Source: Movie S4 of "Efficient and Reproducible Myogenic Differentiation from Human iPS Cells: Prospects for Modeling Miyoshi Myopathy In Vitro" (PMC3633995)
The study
The authors put a doxycycline-inducible MYOD1 gene into hiPSCs to turn them into muscle cells, and test whether cells from a patient with Miyoshi myopathy can be used to model the disease. The patient carries two mutations in DYSFERLIN, a gene previously linked to muscle membrane repair.

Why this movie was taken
It is the membrane repair assay on a differentiated myofiber from the patient hiPSCs (clone MyoD-MM #5 according to the text), without added DYSFERLIN. Companion movies show patient cells given DYSFERLIN and non-disease control cells. The sarcolemma is damaged with a two-photon laser in the presence of FM1-43, a green fluorescent dye used to follow dye entry into the injured cell. The red circle marks the damaged point. Single panel, confocal; the printed clock runs from 0.0 to 293.8 s. The exact moment of the laser hit on this clock is not stated. Scale bar 20 µm. The overprinted sentence is the authors' annotation, not part of the image.

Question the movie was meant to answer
After laser injury, does FM1-43 fluorescence in the patient-derived myofiber change, and if so where and over what time?

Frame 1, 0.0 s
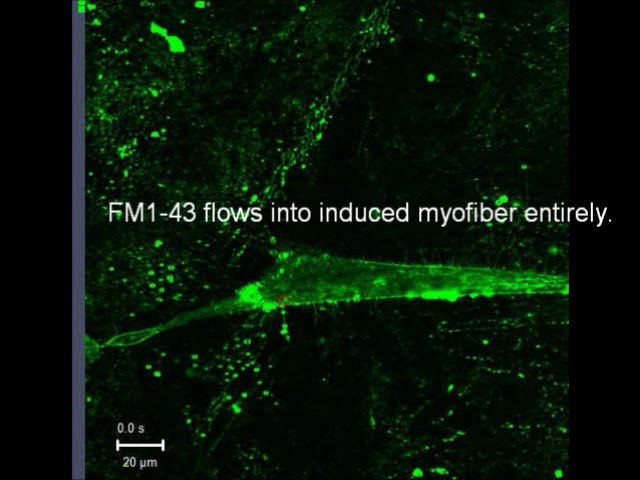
The patient-derived myofiber lies as a long, tapering cell among other cells, and its sarcolemma is the barrier about to be tested. FM1-43 is nearly dark in water and fluoresces when it inserts into lipid. It stains the outer membrane leaflet but does not readily cross intact bilayer, so a tear lets it reach the much larger pool of internal membranes. In healthy muscle, calcium entering through a tear triggers repair within seconds to about a minute: vesicles and membrane-binding proteins gather at the wound and reseal it, with dysferlin, a calcium-binding C2-domain protein, known from other work to assist. The assay asks how far and for how long dye enters when both DYSFERLIN copies are mutated.

For now the fiber looks largely intact: FM1-43 traces a thin sarcolemma with fine hair-like projections, while the interior is only moderately stained, with faint lengthwise streaks and spots, probably surface folds or endocytosed membrane. Very bright patches already sit beside the marked target and farther along the same edge. The distant one argues against injury as their sole cause; they may be adherent debris or folded membrane. Because the hit time is unknown, the nearby patch cannot be assumed to be pre-injury, and later entry must be judged against this baseline. Puncta in the surroundings are probably endocytosed dye or membrane fragments.

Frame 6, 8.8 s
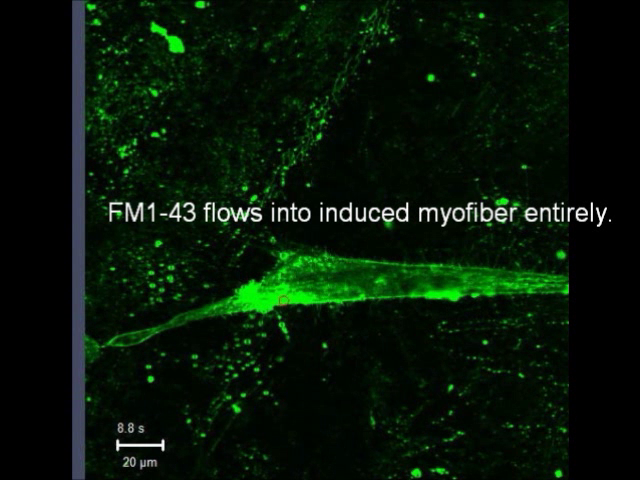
The sarcolemma has most likely been breached, and FM1-43 is now reaching membranes inside the myofiber. Intense staining fills the target, joins the patch beside it and extends about 15 µm along the fiber on the other side. The hit therefore probably fell between these two clock readings, which makes the nearby patch more likely pre-injury.

Dye entering through the tear would insert into organelle membranes such as sarcoplasmic reticulum and mitochondria. Binding there captures dye close to the wound, which would explain a dense local zone while the fiber farther along stays only moderately stained. Vesicles gathering at the wound could add signal, but this dye cannot separate them from stained organelles. The opposite shoulder shows more puncta and the narrow tail is brighter, suggesting wider entry, although a small focal shift or contraction could contribute.

Early entry is expected in healthy muscle too, so this does not yet show failed repair; continued spread would be more telling.

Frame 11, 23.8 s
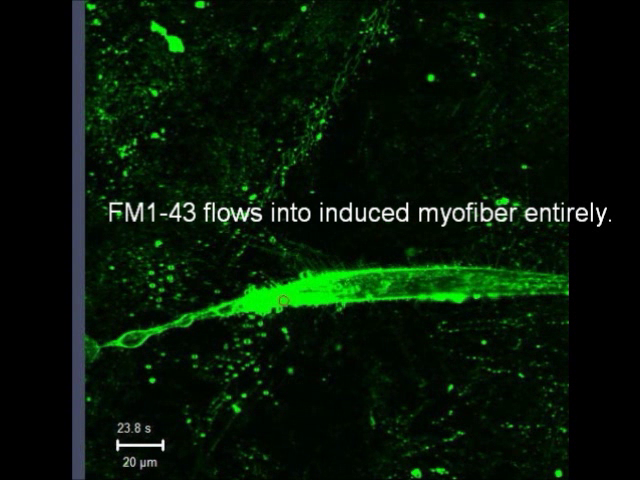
The myofiber is still filling with FM1-43 and has also pulled itself inward, as if calcium entering through the tear has triggered contraction. Within these 15 s the broad shoulder opposite the wound withdrew by roughly 10 µm, leaving faint strands where it had been attached, probably retraction fibers. Surrounding puncta stayed in place and in focus, so this is movement of the fiber itself, not a focal shift. Calcium-driven actomyosin contraction is the likely cause, although loss of adhesion or cytoskeletal collapse could add to it.

Dense staining now spans the fiber's width at the wound and reaches about 25 µm along it, farther along one edge, compared with 15 µm before. Continued entry fits a tear not yet sealed, but dye already inside could also redistribute, and compaction concentrates stained membrane. Farther along, the interior remains only partly filled. Small rounded blebs edge the wound, and the tail has become brighter and beaded, perhaps from swelling or cytoskeletal breakdown.

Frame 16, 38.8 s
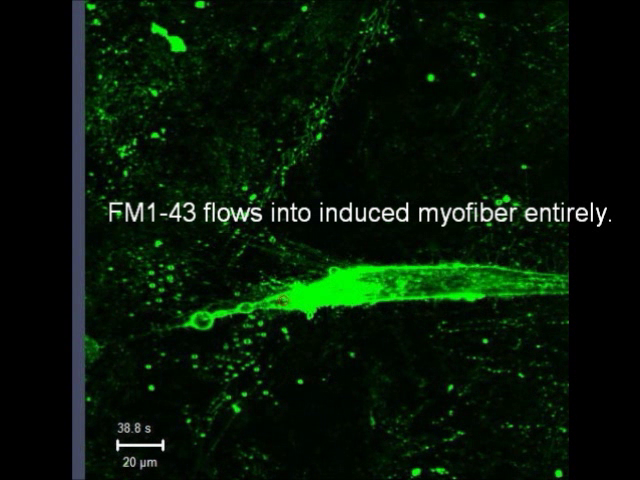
The myofiber has lost its hold at the tail and recoiled along its length, which strengthens the case for contraction after injury. The tail bead nearest the neighboring cell moved about 30 µm toward the fiber body, trailing only a faint thread, while the dense wound end shifted about 20 µm and a patch farther along about 8 µm. This graded shortening suggests tension, probably calcium-driven, pulling against failing adhesions. The bead already had a dim core inside a stained outline while the tail was stretched. It has now rounded from a spindle about 18 by 7 µm to a ring about 13 by 9 µm, so slackening at nearly constant volume can explain its shape without swelling.

The FM1-43 front lies about 16 µm farther along, but much of that is carried by the fiber's movement. Relative to a surface bleb and an interior spot that appear to be the same ones as before, dye probably spread a few micrometers, while the fiber between them compacted. Entry may be continuing, yet the far interior is still only partly stained. The injured membrane has left the circle, which now covers only thin strands and fragments.

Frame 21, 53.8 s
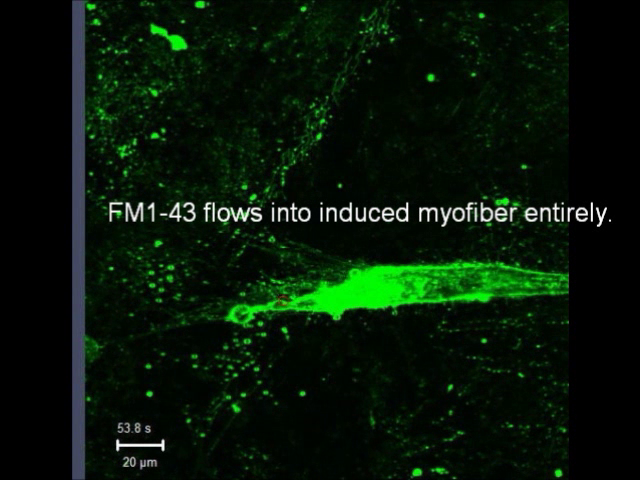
The injured myofiber is still shortening toward its far end, but more slowly, as if the tension were running down or the remaining attachments were resisting. The ring-shaped tail bead recoiled about 17 µm, against roughly 30 µm in the preceding 15 s, while the dense wound end moved about 12 µm and structures farther along moved less. Faint strands and puncta mark the tail's old path, probably retraction fibers and membrane left on the substrate.

The FM1-43 front advanced about 11 µm, yet the surface bleb beside it moved about 9 µm, so transport with the fiber explains most of that. The front also closed by a few micrometers on the interior spot ahead, where staining is slightly stronger. That fits slow dye spread, though compaction would look similar. At least 45 s after the likely hit, dye is neither clearly confined nor filling the whole fiber. Because the dense zone is near saturation, further entry there would be hidden, so resealing remains unresolved.

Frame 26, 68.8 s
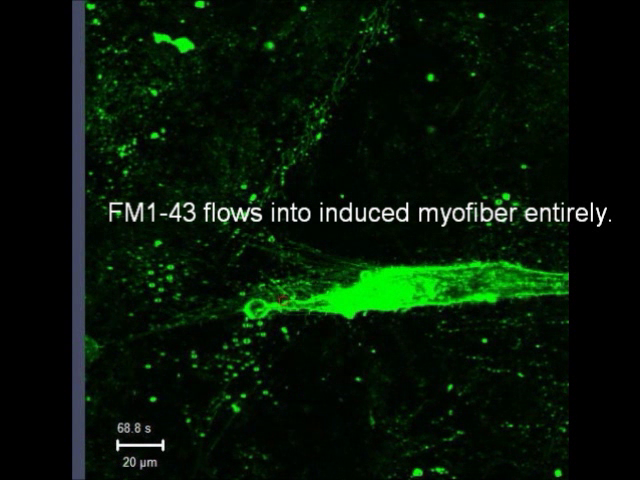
The myofiber's recoil is dying down, probably because contractile tension has largely been spent or the remaining attachments now balance it. The tail bead moved only about 7 µm, against 17 µm in the preceding interval, while the dense wound end moved about 5 µm and the bright patch farther along about 3 µm. Strands still run from the withdrawn shoulder to its former footprint, probably retraction fibers. The bead keeps its dim core inside a stained rim and is about the same size as before, as expected of a slack piece of tail holding little internal membrane, with no sign yet of swelling.

The FM1-43 front advanced about 4 µm, roughly as far as the blebs beside it, so little new spread is evident relative to the fiber. At least 60 s after the likely hit, the far interior remains partly stained. This could mean entry is slowing, or that membranes near the wound still capture incoming dye; saturation there hides the difference, so a lull in spread is not evidence of resealing.

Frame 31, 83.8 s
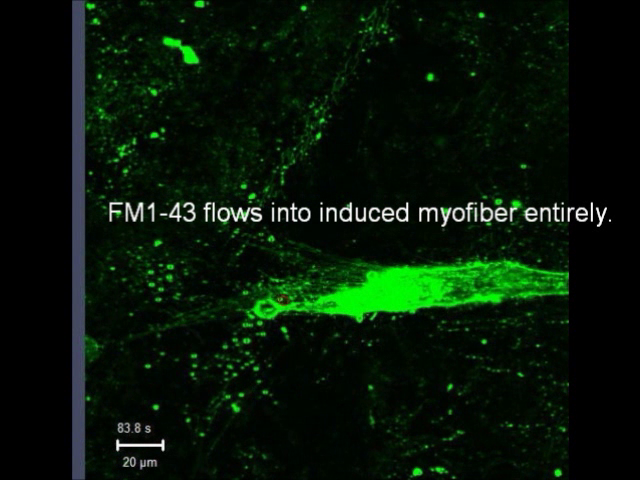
The myofiber is still creeping toward its far end, while FM1-43 staining again gains ground inside it. The tail bead moved about 4 µm, against 7 µm before, and the bleb on the lower edge of the wound end about as much, so recoil continues to fade. The dense zone advanced more than the upper-edge bleb beside it, which moved only about 3 µm. It has partly merged with the stained spot just ahead, and the streaked interior beyond looks a little more evenly stained. Slow dye spread through internal membranes probably contributes, although compaction could also close such a small gap. The lull in the last interval therefore did not mark a stop, but whether new dye is still entering remains unclear.

The lower bleb now shows a dim core, probably sarcolemma lifted off the cortex around membrane-poor cytosol. The tail bead has become less round, giving no sign of further swelling, though a change in the optical section through it is possible.

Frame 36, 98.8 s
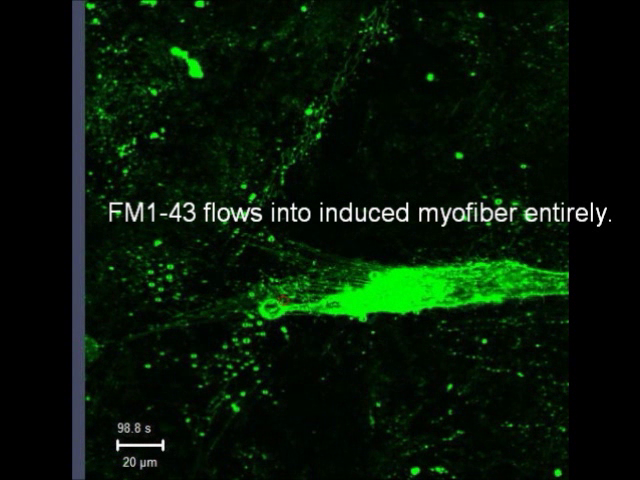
The myofiber's recoil has nearly run out, yet FM1-43 is still advancing inside it, so spread is now easier to separate from the fiber's own movement. The tail bead moved only about 2 µm, and the upper and lower blebs at the wound end little more than 1 µm. The dense front gained roughly 2 µm, little more than those blebs, but it absorbed more of the spot ahead. The streaked interior farther along also brightened by nearly a tenth while the neighboring cells hardly changed. Dye is therefore probably moving onto previously less stained internal membranes, with compaction a smaller contributor than before.

At least 90 s after the likely hit, this continued spread fits a wound that remains open, as dysferlin loss would predict. However, dye already inside could also move between membranes after resealing, so the advance does not prove ongoing entry. Farther along, the interior is still streaked and only partly filled. The tail bead is round again around its dim core, so its earlier distortion was probably temporary or a sectioning effect rather than lasting collapse.

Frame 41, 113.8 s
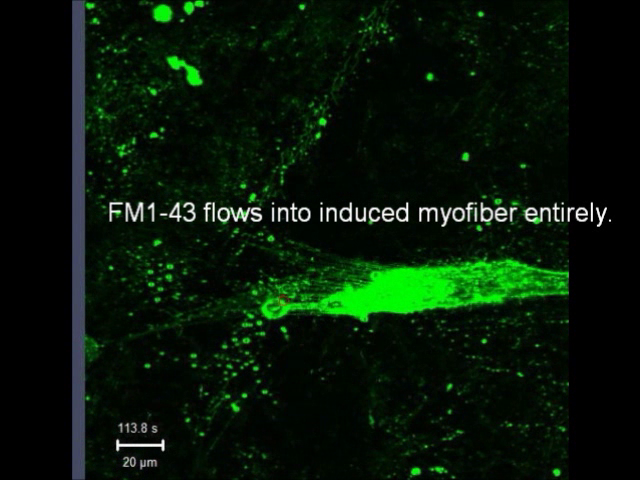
The myofiber has almost stopped shortening, while FM1-43 still creeps onto membranes deeper inside it. The tail bead moved only about 1 µm and the blebs at the wound end less, but the dense zone gained roughly 2 µm and further blurred its boundary with the spot ahead. The streaked interior farther along also brightened by several percent while the neighboring cells stayed level. With so little movement left, compaction is a weak explanation, so slow dye spread is more likely. Whether it is fed by new entry or by dye already inside remains unresolved. At least 105 s after the likely hit, that region is still only partly filled.

Where the wound end narrows toward the tail, a dim, membrane-poor pocket with a stained rim has become clearer. It has kept a nearly constant distance of about 27 µm from the tail bead for the past minute, so it is probably another hollow varicosity of the tail, now embedded in dense staining, rather than a newly swelling vacuole. The dim core of the lower bleb is no longer evident, perhaps because stained membrane entered it or the optical section through it changed.

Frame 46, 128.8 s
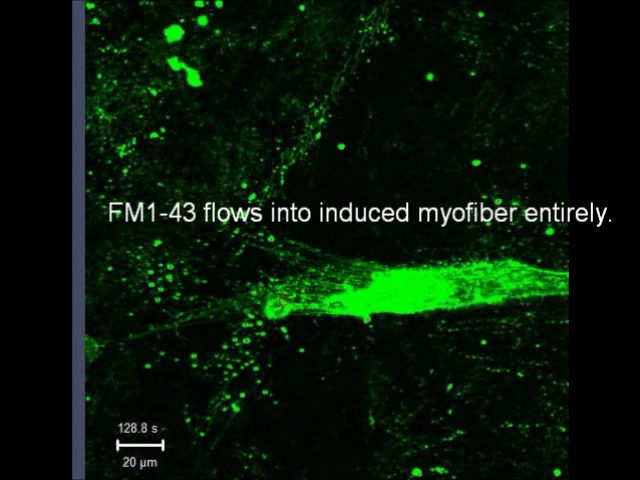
The myofiber is now close to mechanical rest, and the dense FM1-43 front has hardly moved relative to it. The front and the blebs at the wound end each shifted only about 1 µm, so clear forward spread, seen over the previous interval, is not evident here. Farther along, the streaked interior looks slightly more evenly stained, which fits sparse dye reaching membranes ahead of the dense zone, though the difference is small. At least 120 s after the likely hit, that region is still only partly filled, and saturation behind the front would hide any further entry.

The tail bead changed more. It crept about 2 µm and went from a clear ring around a dim core to a more irregular, filled-in body. Its membrane may have folded or partly collapsed, or stained membrane may have entered the core, but a changed optical section remains possible, as with its earlier brief distortion. The lower bleb again shows a dim core, so its apparent filling was probably a sectioning effect or temporary.

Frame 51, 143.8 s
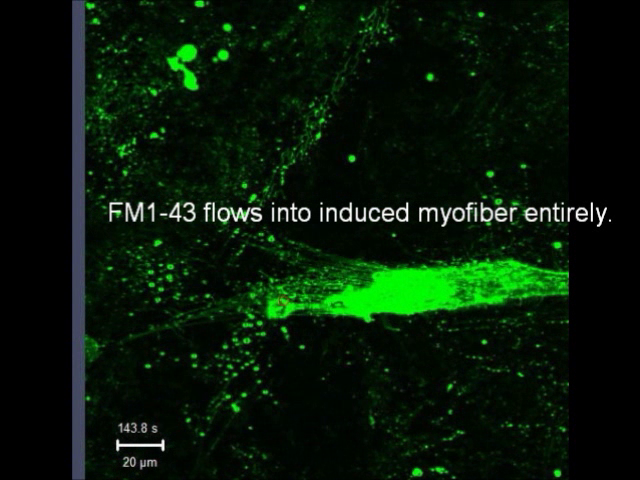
The myofiber is now essentially at mechanical rest, while FM1-43 still reaches a little more membrane ahead of the dense zone. The dense front and the wound end shifted by less than about 1 µm, but the streaked interior farther along brightened by a few percent although the neighboring cells did not. At least 135 s after the likely hit, dye movement ahead of the front is slow but has not stopped, perhaps because membranes near the wound still capture much of it. Saturation there hides whether more is entering through the tear.

The fiber's surface membrane is still remodeling. The tail bead has become angular, which probably reflects partial deflation while strands hold its corners, and makes a passing sectioning effect less likely. The lower bleb has lost its ring shape, and a faint curved strand has appeared beside it, possibly collapsed or displaced membrane. Several bright bodies around the fiber moved together by about 7 µm while the cells stayed put, so these are loose material carried by fluid, and flow may have disturbed the bleb too.

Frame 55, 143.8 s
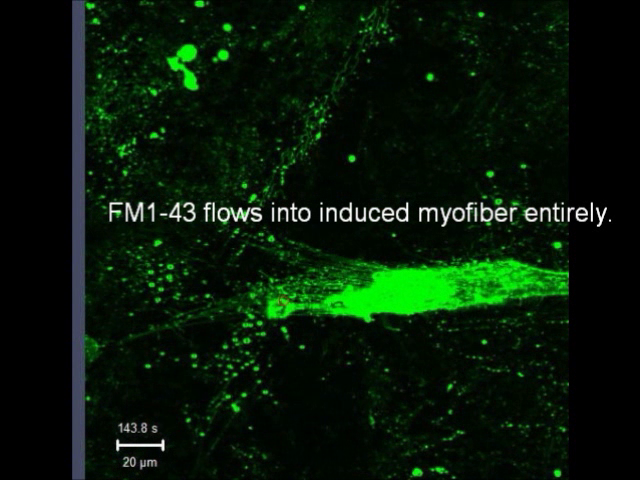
No biological time passes here: the clock stays at 143.8 s and the myofiber, its surroundings and its FM1-43 staining are identical, because each confocal image is held on screen for several movie frames. The stillness says nothing about resealing or about whether the fiber has come to rest.

The held view does allow a check of the authors' annotation, which says dye enters the fiber "entirely". FM1-43 labels the whole visible length, but unevenly: about 50 µm at the wound end is densely stained across the fiber's width, while roughly the next 50 µm remains streaked, with dim gaps between stained membranes. Some of that distant staining was present from the start, and the fiber runs out of view. The supported reading so far is extensive entry well beyond the target, consistent with poor repair without functional dysferlin, but not yet uniform filling. Attributing it to dysferlin loss needs the companion movies of control and DYSFERLIN-supplied fibers.

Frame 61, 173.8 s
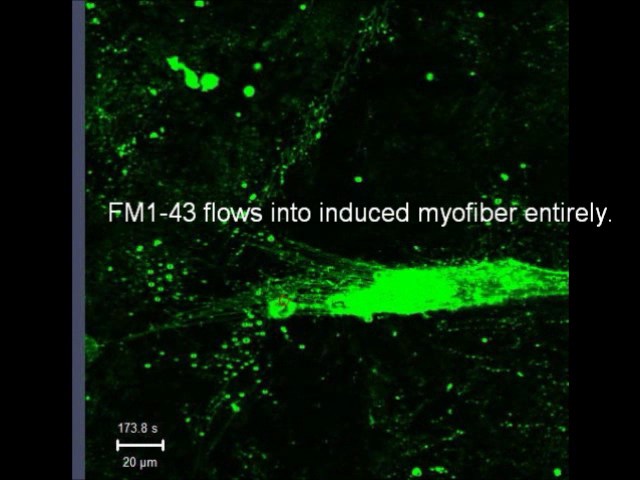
The myofiber stays at mechanical rest, yet FM1-43 continues to accumulate ahead of its dense zone. The dense front and wound end hold their positions to within about 1 µm, while the streaked interior beyond brightened by about a tenth over these 30 s. Midway, the neighboring cells dimmed by about a quarter and largely recovered, as a brief focal shift would produce, so a rise in overall brightness cannot explain the fiber's gain. With the fiber still, compaction cannot either. At least 165 s after the likely hit, dye is therefore still moving along internal membranes, fed either by a tear that remains open or by dye captured earlier near the wound, where saturation hides any gain or loss.

The tail bead went from angular back to a rounded ring around a dim core, then kept that form. This argues against the lasting deflation suggested earlier; the compartment probably deformed temporarily or was sectioned differently. The curved strand beside the lower bleb has gone while the bleb remains, so it was more likely a loose fragment than collapsed bleb membrane. Loose bodies again drifted, one cluster swinging around, while the cells stayed put, which fits continuing fluid flow.

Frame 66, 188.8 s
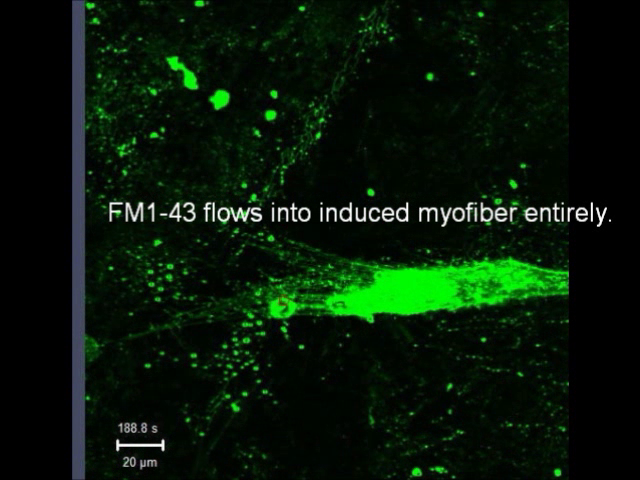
The myofiber stays at mechanical rest while FM1-43 still gains slowly in the interior beyond its dense zone. The dense front, the tail bead and the lower bleb moved by about 1 µm or less. The streaked region farther along brightened by about 3%, and the part nearest the edge of view by about 5%, while the neighboring cells did not change. At least 180 s after the likely hit, the dense boundary is nearly stationary but dye spread past it has not stalled. Ongoing entry or transfer of dye from the saturated zone could supply it. The bead keeps its ring around a dim core, and the membrane-poor pocket near the wound end also persists, so neither compartment is visibly swelling or collapsing.

The loose bodies moved much more. Several drifted roughly 5–14 µm toward the fiber's side, and one broke away from its cluster, while the cells and other puncta held still. This supports fluid flow carrying unattached, stained material, probably debris from dead cells, rather than any response by the injured fiber.

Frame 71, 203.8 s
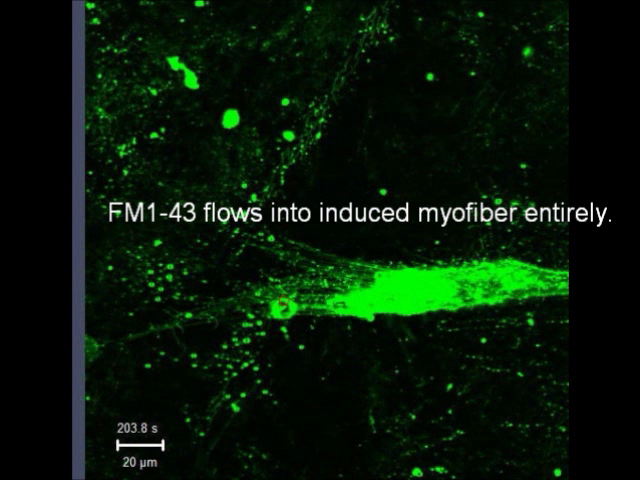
The injured myofiber remains at mechanical rest, and FM1-43 keeps building up slowly beyond a dense front that has moved only about 1–2 µm in 60 s. The streaked interior farther along gained about 3–5% again, and more of it is now brightly stained than not near its far shoulder, although dim gaps persist closer to the front. Neighboring cells remain only finely outlined and speckled and barely changed, so uptake across intact membrane, such as by endocytosis, is unlikely to explain the fiber's filling. Dye may still be entering, or may be leaving saturated membranes near the wound for less stained ones ahead.

The tail bead keeps its ring and dim core. The membrane-poor pocket at the wound end has become less distinct and its rim more broken, perhaps because it is collapsing or stained membrane is moving in, though a slightly different optical section could look the same. Loose bodies drifted roughly 5–12 µm toward or along the fiber, while one elongated clump stayed put, probably because it is attached; this again fits fluid flow.

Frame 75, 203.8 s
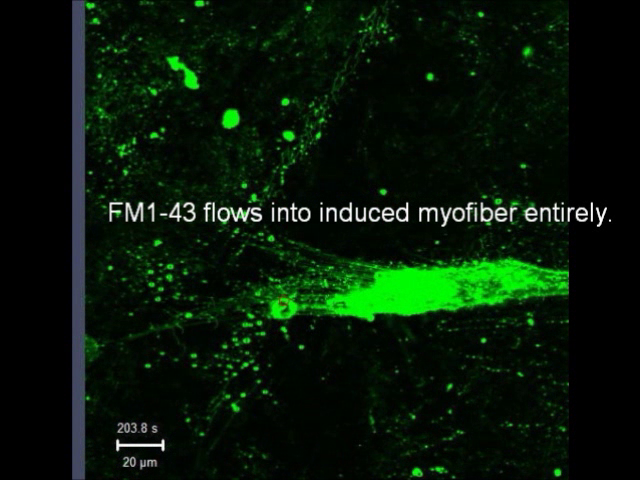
The myofiber has no time to respond here: the clock is held at 203.8 s, and the fiber, its neighbors and the loose bodies are all unchanged, because the same confocal image is still on screen. The stillness is no evidence of resealing or of a stall in dye entry.

The held view shows that the ring-shaped compartment now lying at the marked target is the tail bead that recoiled there, not the wound. The injured membrane was pulled away toward the fiber body, where the dense FM1-43 zone lies, so staining at the original target no longer reports entry through the tear. Any measurement fixed to that spot would mix dye entry with the fiber's movement. The fiber itself is still stained along its visible length but unevenly, so "entirely" again describes the extent of staining better than its uniformity.

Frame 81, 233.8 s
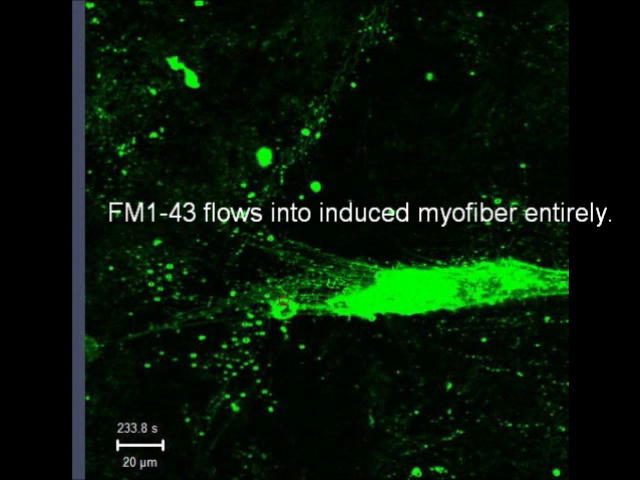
The myofiber stays at mechanical rest, and FM1-43 continues to fill its interior slowly. The dense front holds within about 1 µm, but the part of the fiber nearest the edge of view brightened by about 6% and the dim gaps just beyond the front also gained signal, while the neighboring cells did not brighten. At least 225 s after the likely hit, this part of the fiber is fuller but still not uniform. The continued rise gives no sign that the dye supply has ended, although dye captured in the saturated zone could feed it after resealing.

The membrane-poor pocket at the wound end is clear again, so its earlier fading was probably a sectioning effect rather than collapse. Midway through the interval, the retraction fibers dimmed while the stalk joining the tail bead to the fiber thickened, and both then largely reverted, as a brief focal shift would produce. The bead keeps its ring and dim core, so neither compartment shows progressive swelling.

Loose bodies drifted roughly 16–25 µm toward the fiber, while the attached clump and cells stayed put, again fitting fluid flow.

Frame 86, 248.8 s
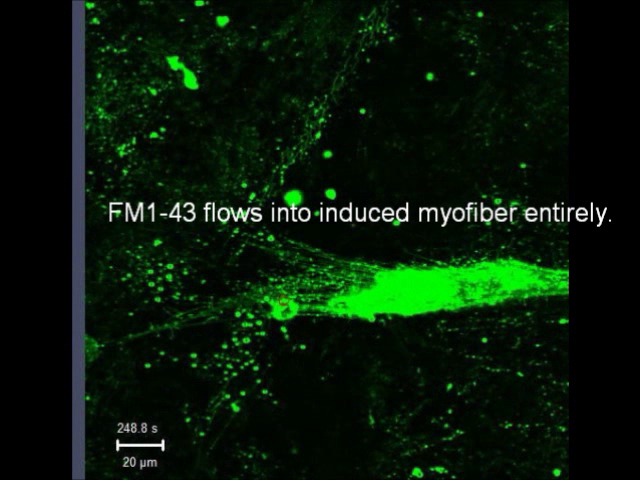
The myofiber remains at mechanical rest, and FM1-43 staining beyond the dense front is fuller again at least 240 s after the likely hit. The dense front and lower bleb keep their positions within about 1 µm. The streaked region ahead looks more evenly stained, with smaller dim gaps. However, the retraction fibers and the strand toward the neighboring cell sharpened at the same time, and the other cells brightened too, as expected if the optical section moved slightly toward the substrate. The gain matches the slow rise of the preceding intervals, so continued filling probably contributes, but this interval alone cannot separate it from the focal change.

The same shift probably explains why the membrane-poor pocket lost its clear outline beneath fine streaks and why the tail bead's core shrank and became irregular; neither is good evidence of collapse. Whether the tear has resealed remains hidden by saturation.

Loose bodies drifted about 7–22 µm, mostly toward the fiber, while the attached clump stayed put. Their unequal speeds fit debris carried at different heights in flowing fluid.

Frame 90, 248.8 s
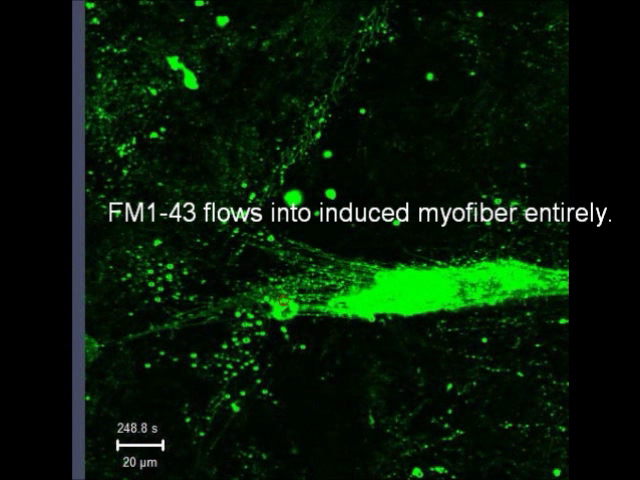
The myofiber has no time to respond here: the clock is held at 248.8 s, and the fiber, its retraction fibers and the loose bodies are all unchanged. The same confocal image is still on screen, so the stillness says nothing about resealing or dye entry.

The held view does show what still anchors the fiber. Beaded strands fan from the dense wound end back over the fiber's former footprint, and several thin parallel strands link that end to the tail bead. The bead therefore does not appear to have pinched off completely, although the image cannot show whether its interior is still continuous with the fiber's. These strands are probably membrane tethers left at old adhesions, and they may help hold the shortened fiber in place. Their FM1-43 signal needs no tear, because the dye stains outer membrane directly, so they should not be counted as dye entry.

